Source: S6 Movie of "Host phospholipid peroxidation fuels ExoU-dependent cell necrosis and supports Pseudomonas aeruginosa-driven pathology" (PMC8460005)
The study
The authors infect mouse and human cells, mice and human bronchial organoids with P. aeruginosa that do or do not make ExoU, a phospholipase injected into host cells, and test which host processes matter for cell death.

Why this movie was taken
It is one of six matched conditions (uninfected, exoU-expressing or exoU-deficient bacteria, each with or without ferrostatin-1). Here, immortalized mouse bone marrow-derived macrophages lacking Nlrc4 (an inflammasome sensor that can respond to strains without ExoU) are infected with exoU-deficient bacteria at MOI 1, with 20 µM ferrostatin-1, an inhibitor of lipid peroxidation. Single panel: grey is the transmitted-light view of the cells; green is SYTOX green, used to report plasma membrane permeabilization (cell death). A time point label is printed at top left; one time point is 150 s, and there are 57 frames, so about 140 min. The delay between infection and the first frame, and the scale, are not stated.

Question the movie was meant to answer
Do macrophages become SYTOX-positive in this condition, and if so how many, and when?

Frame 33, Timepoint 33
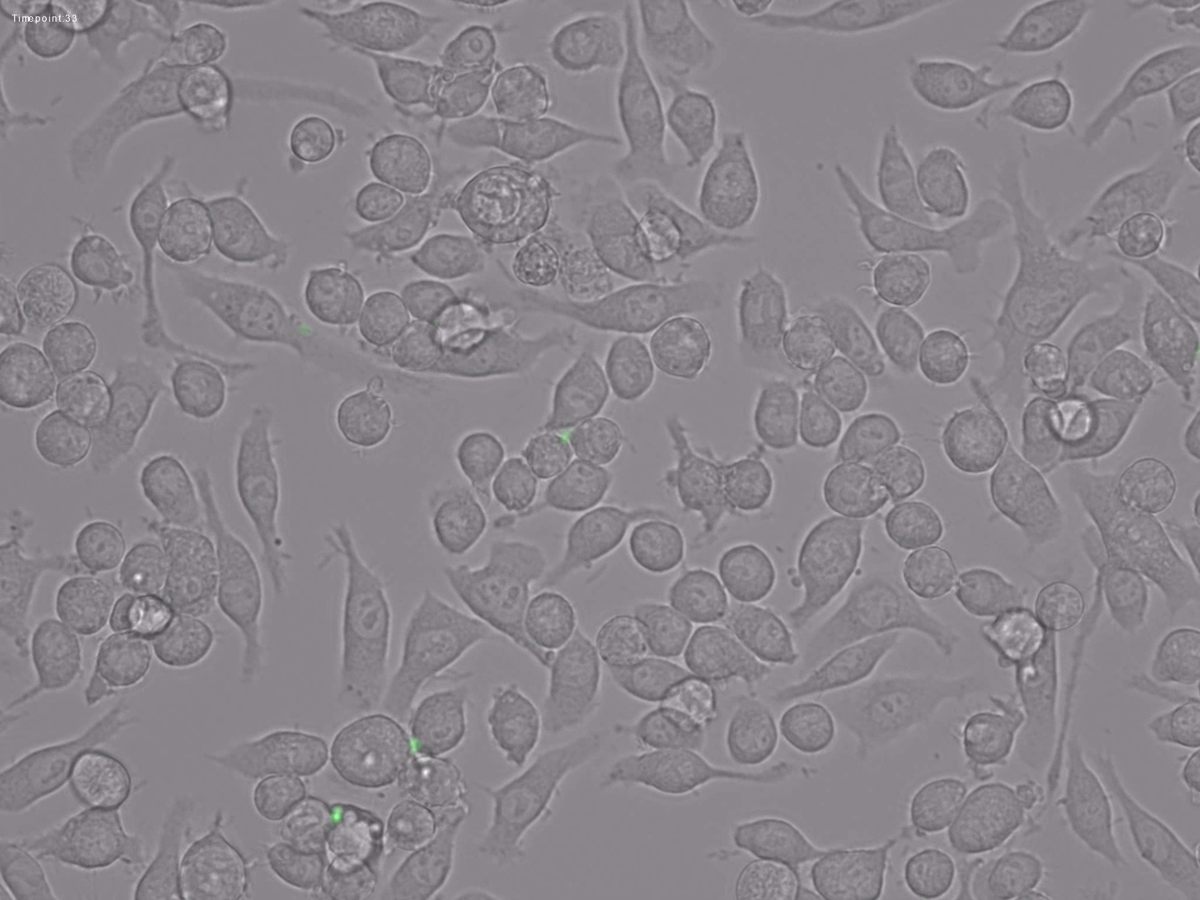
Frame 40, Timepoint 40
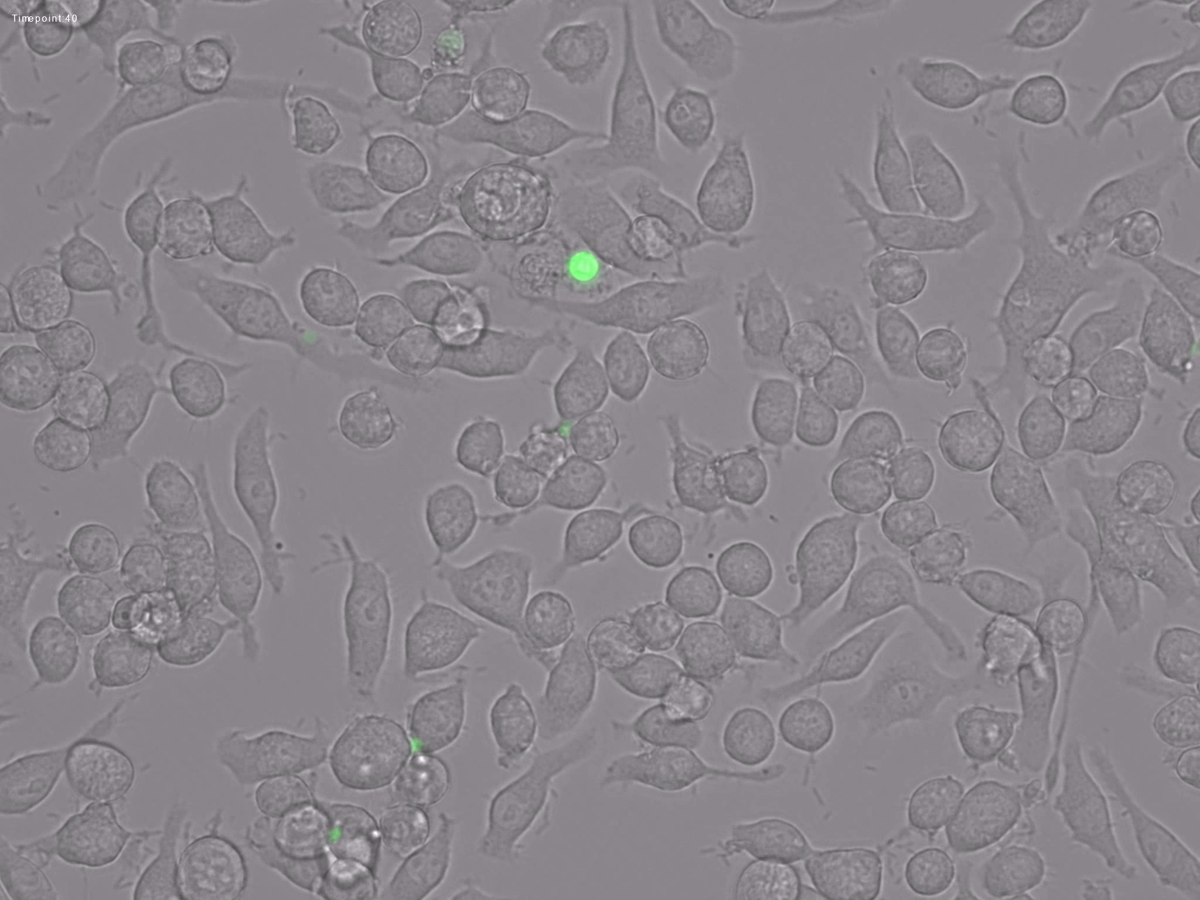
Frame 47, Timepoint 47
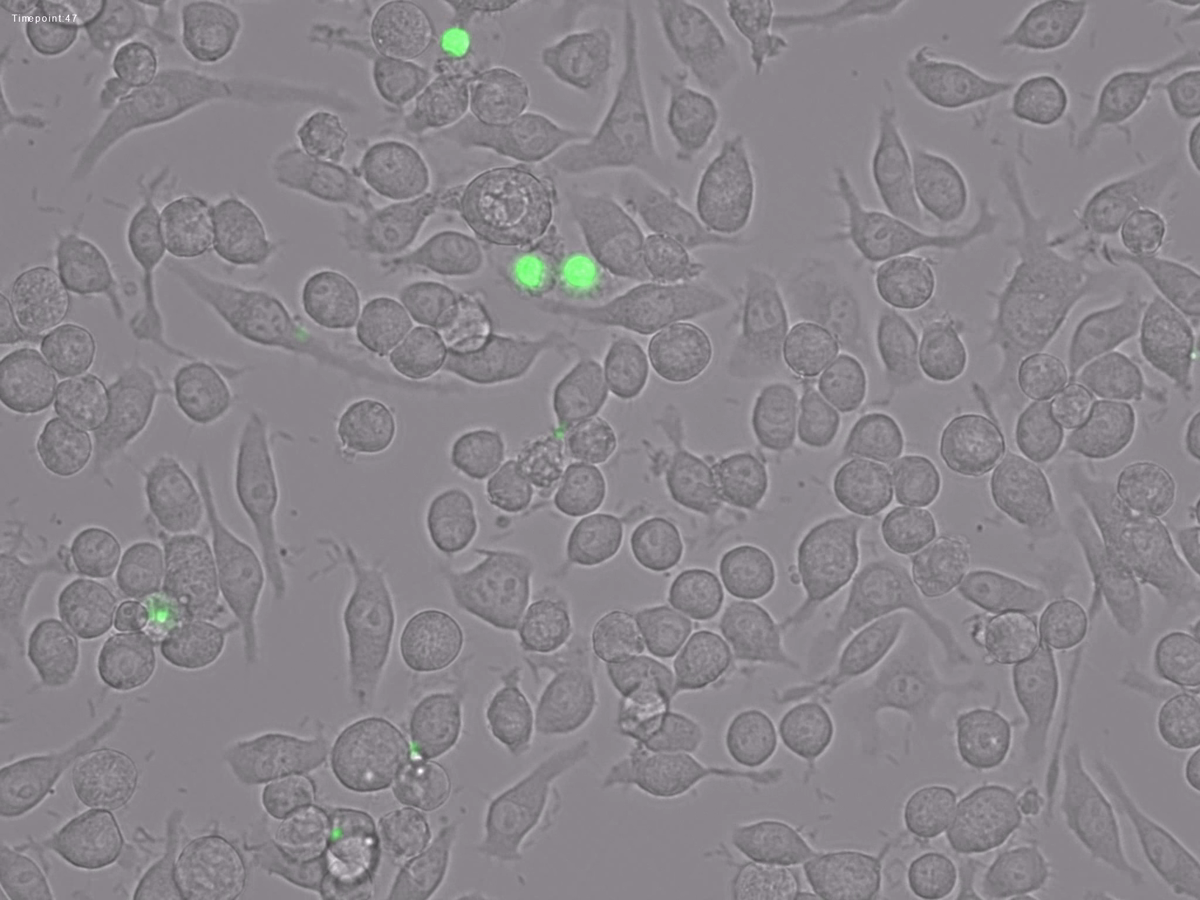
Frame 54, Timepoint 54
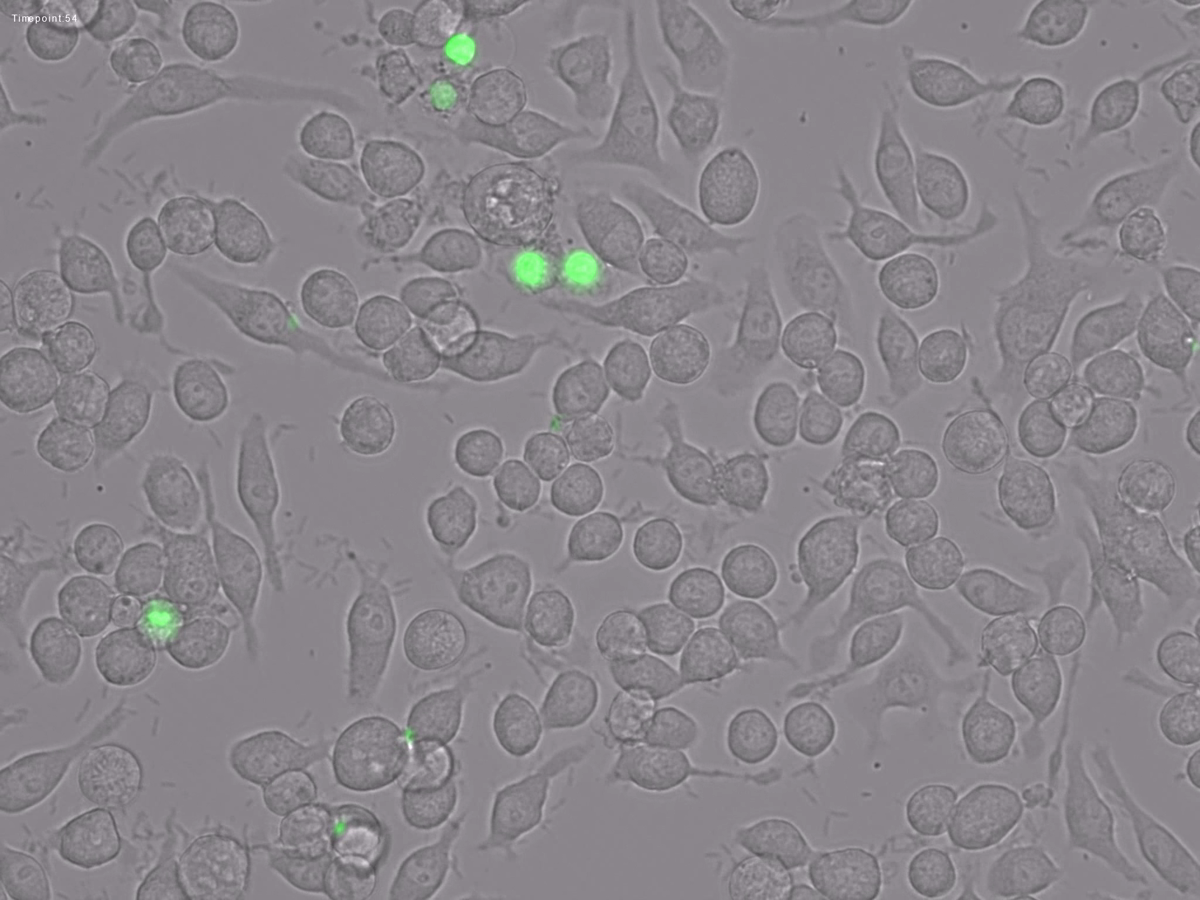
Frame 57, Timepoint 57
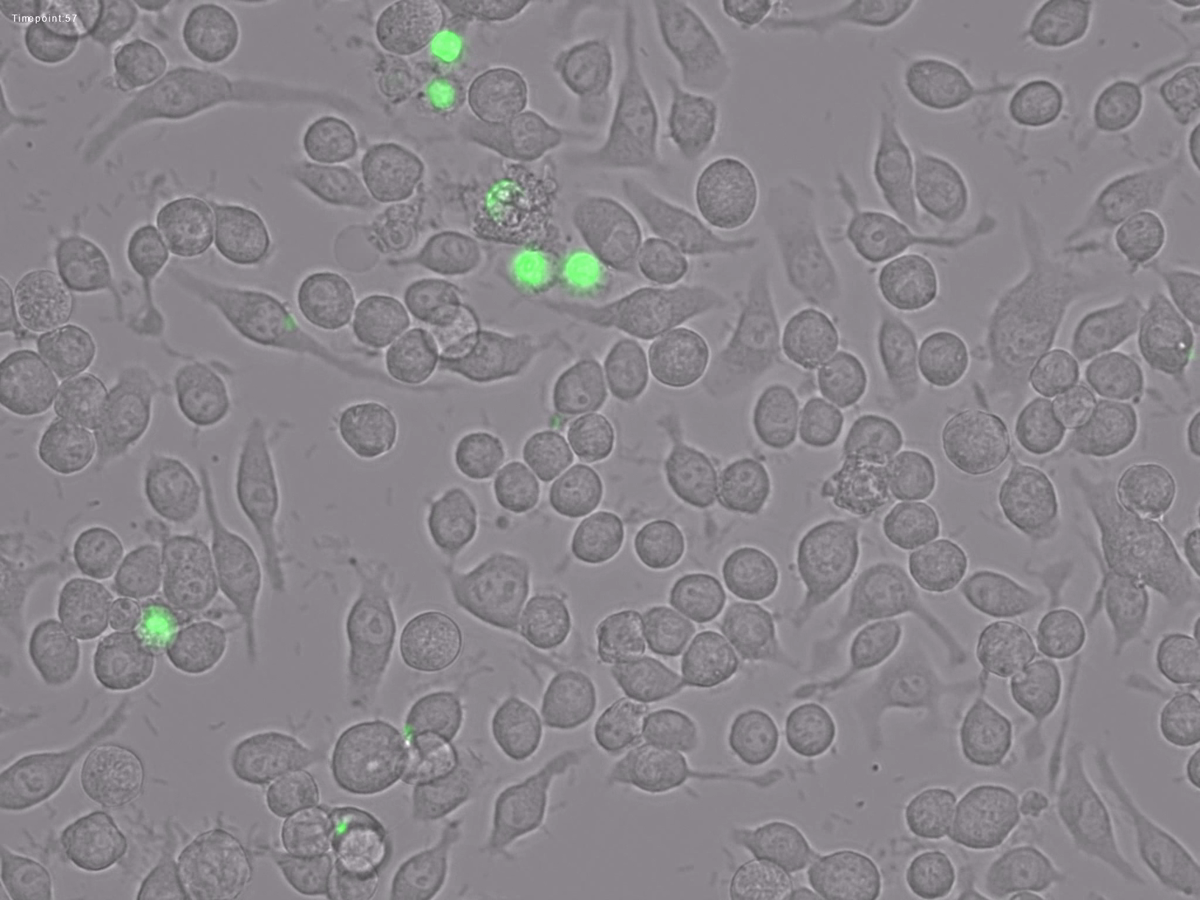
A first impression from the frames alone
Rods accumulate at one cell-process tip and stay outside living cells, away from the deaths. A small hook or forked structure at the process tip is joined by separate short rods in later frames, and a loose patch of rods covers the gap by about frames 47-57. Their rod shape and increase fit a surface-attached P. aeruginosa microcolony, though identity is inferred. Nearby macrophages neither clear the patch nor admit SYTOX, while clear deaths occur elsewhere. Visible local bacterial load is therefore not sufficient for lysis over this time, which weakens the explanation of the death clusters by extracellular bacterial density. Poor uptake could reflect toxins that impair phagocytosis in other work or simply little contact.

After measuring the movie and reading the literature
Bacteria multiply outside macrophages that stay intact nearby
One rod beside a macrophage's tip lengthens, splits and becomes a loose patch while the nine nearest cells stay intact, but rods build up in other gaps too and so few cells die that the patch cannot show why others do.

The main inference fails its test. To say that outside bacterial density does not explain the deaths, rod load must be compared beside dying and living cells. Dying cells have too little open gap for that. At frame 47, 0 of 6 death sites had a detected rod nearby (P=0.035, biased low); at frame 57, 5 of 6 did, at a higher density per gap area than random points. The movie cannot decide.

The rods themselves are real. One tracked rod beside a spindle cell's tip lengthens from 18 to 26 px in 14 frames, splits by frame 22, and the short piece lengthens again. By hand count the patch grows from 1 rod to ten or more. Three of 3 gaps followed in S6 gain rods. This is how dividing bacteria behave and not how retraction fibres do, although the tip does retract and a fork arm may be a fibre. Identity as P. aeruginosa is inferred; late arrivals add to division.

The first reader's account needs correcting: rods are there from frame 1, the cell is not fixed, and the patch is not a special site, since 18% of random gap discs equal its automatic count.

Nine of 9 cells overlapping a 150 px circle stay SYTOX-negative at the last frame, and 2 of these visibly touch rods. Six nuclei elsewhere do become positive. With deaths this rare, none among nine is expected by chance. It is also expected biologically: exoU-deficient bacteria cause only a few percent lysis in the authors' assays, and live exoU- bacteria are recovered at five hours.

Repetition is weaker than it first looked. The automatic rod count ends highest in S6 (23.6 per 100,000 px) and is higher in S3 and S5 (15-16) than in uninfected S1 and S2 (2.8, 7.8), but the uninfected counts also rise about 3-fold through false hits, S4 does not rise, and one S5 gap followed by eye holds only about 1-3 rods late.

Why rods are not ingested is untested. Toxin block, poor recognition of non-swimmers, low contact or short time all fit. One doomed cell fills with dark granules before it turns green; bacteria inside it are possible, as published for other macrophages, but the granules are unidentified. The passages read in the source paper do not describe these rods. This is ordinary growth of exoU-deficient bacteria beside macrophages, seen in one well.

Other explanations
1. Retraction fibres or debris: FOR: the tip retracts, early fork arms resemble fibres, and the detector finds debris or tips in uninfected movies. AGAINST: lengthening, splitting and turning of detached rods, and rods in open gaps. About 3% for the whole patch; single fork arms may be fibres.
2. Only settling or arriving bacteria: FOR: loose single rods at frames 53-57 and gaps elsewhere fill too. AGAINST: the tracked rod grows and splits in place. About 8% as sole cause; likely a contributor.
3. Toxin-blocked uptake (such as ExoT) against poor recognition, little contact or short time: no test here; no mutants, no inside/outside stain. Cannot tell; PP34's other effectors were not established from the passages read.
4. Local density does promote death: not excluded. 0 of 6 death sites had nearby detected rods at frame 47 (P=0.035, biased) but 5 of 6 did at frame 57, at a higher density per gap area than random points.
5. Bacteria inside cells cause the deaths: 1 doomed cell at (540,265) is filled with dark granules from about frame 21-25 and becomes SYTOX-positive at about frame 41. The granules could equally be vacuoles or dying cytoplasm; living cells were not scored for granules. Untested.

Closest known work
Nearest: PMC3174259 (opened by keyword): macrophages ingest non-swimming P. aeruginosa at least 10-fold less than wild type even after centrifugation. Same: bacteria beside macrophages not ingested. Differs: motility mutants and gentamicin assays; motility is unknown here.
PMC8460005 (source, opened): same experiment in bulk; no single-cell spatial data.
PMC6586356 (opened by keyword): live imaging of GFP PAO1 in J774 cells under gentamicin; cells holding bacteria lyse at 1.5-3 h, uninfected neighbours do not. Same: lysis linked to bacteria inside cells. Differs: extracellular bacteria killed, ExoS-dependent, labelled.
PMC8853526 (opened by keyword): death of invaded epithelial cells, delayed by ExoS; other cell type, antibiotics used.
PMC8929383 (opened by keyword): PA103 exoU and exoT mutants in BMDMs; inflammasome readouts.
PMC5856753 (search opening only): microcolonies growing from single attached rods, no host cells.
Left as new: only an anecdotal single-patch view in this strain and host; no new principle.

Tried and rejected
First detector filled enclosed gaps and skipped the focal patch. Second hit cell-process tips, 44 in uninfected S2 at frame 57; a distance filter left a false-positive floor that itself rises about 3-fold in S1 and S2, so my earlier statement that the rise repeats in S3 and S5 is narrowed to 'not clearly shown'. Checks gave no output and were rewritten. Deaths-versus-rods test is uninformative and changes direction between frames 47 and 57. My earlier doubling time of 40-50 min came from hand counts including arrivals; the measured lengthening gives about 60 min for one rod.

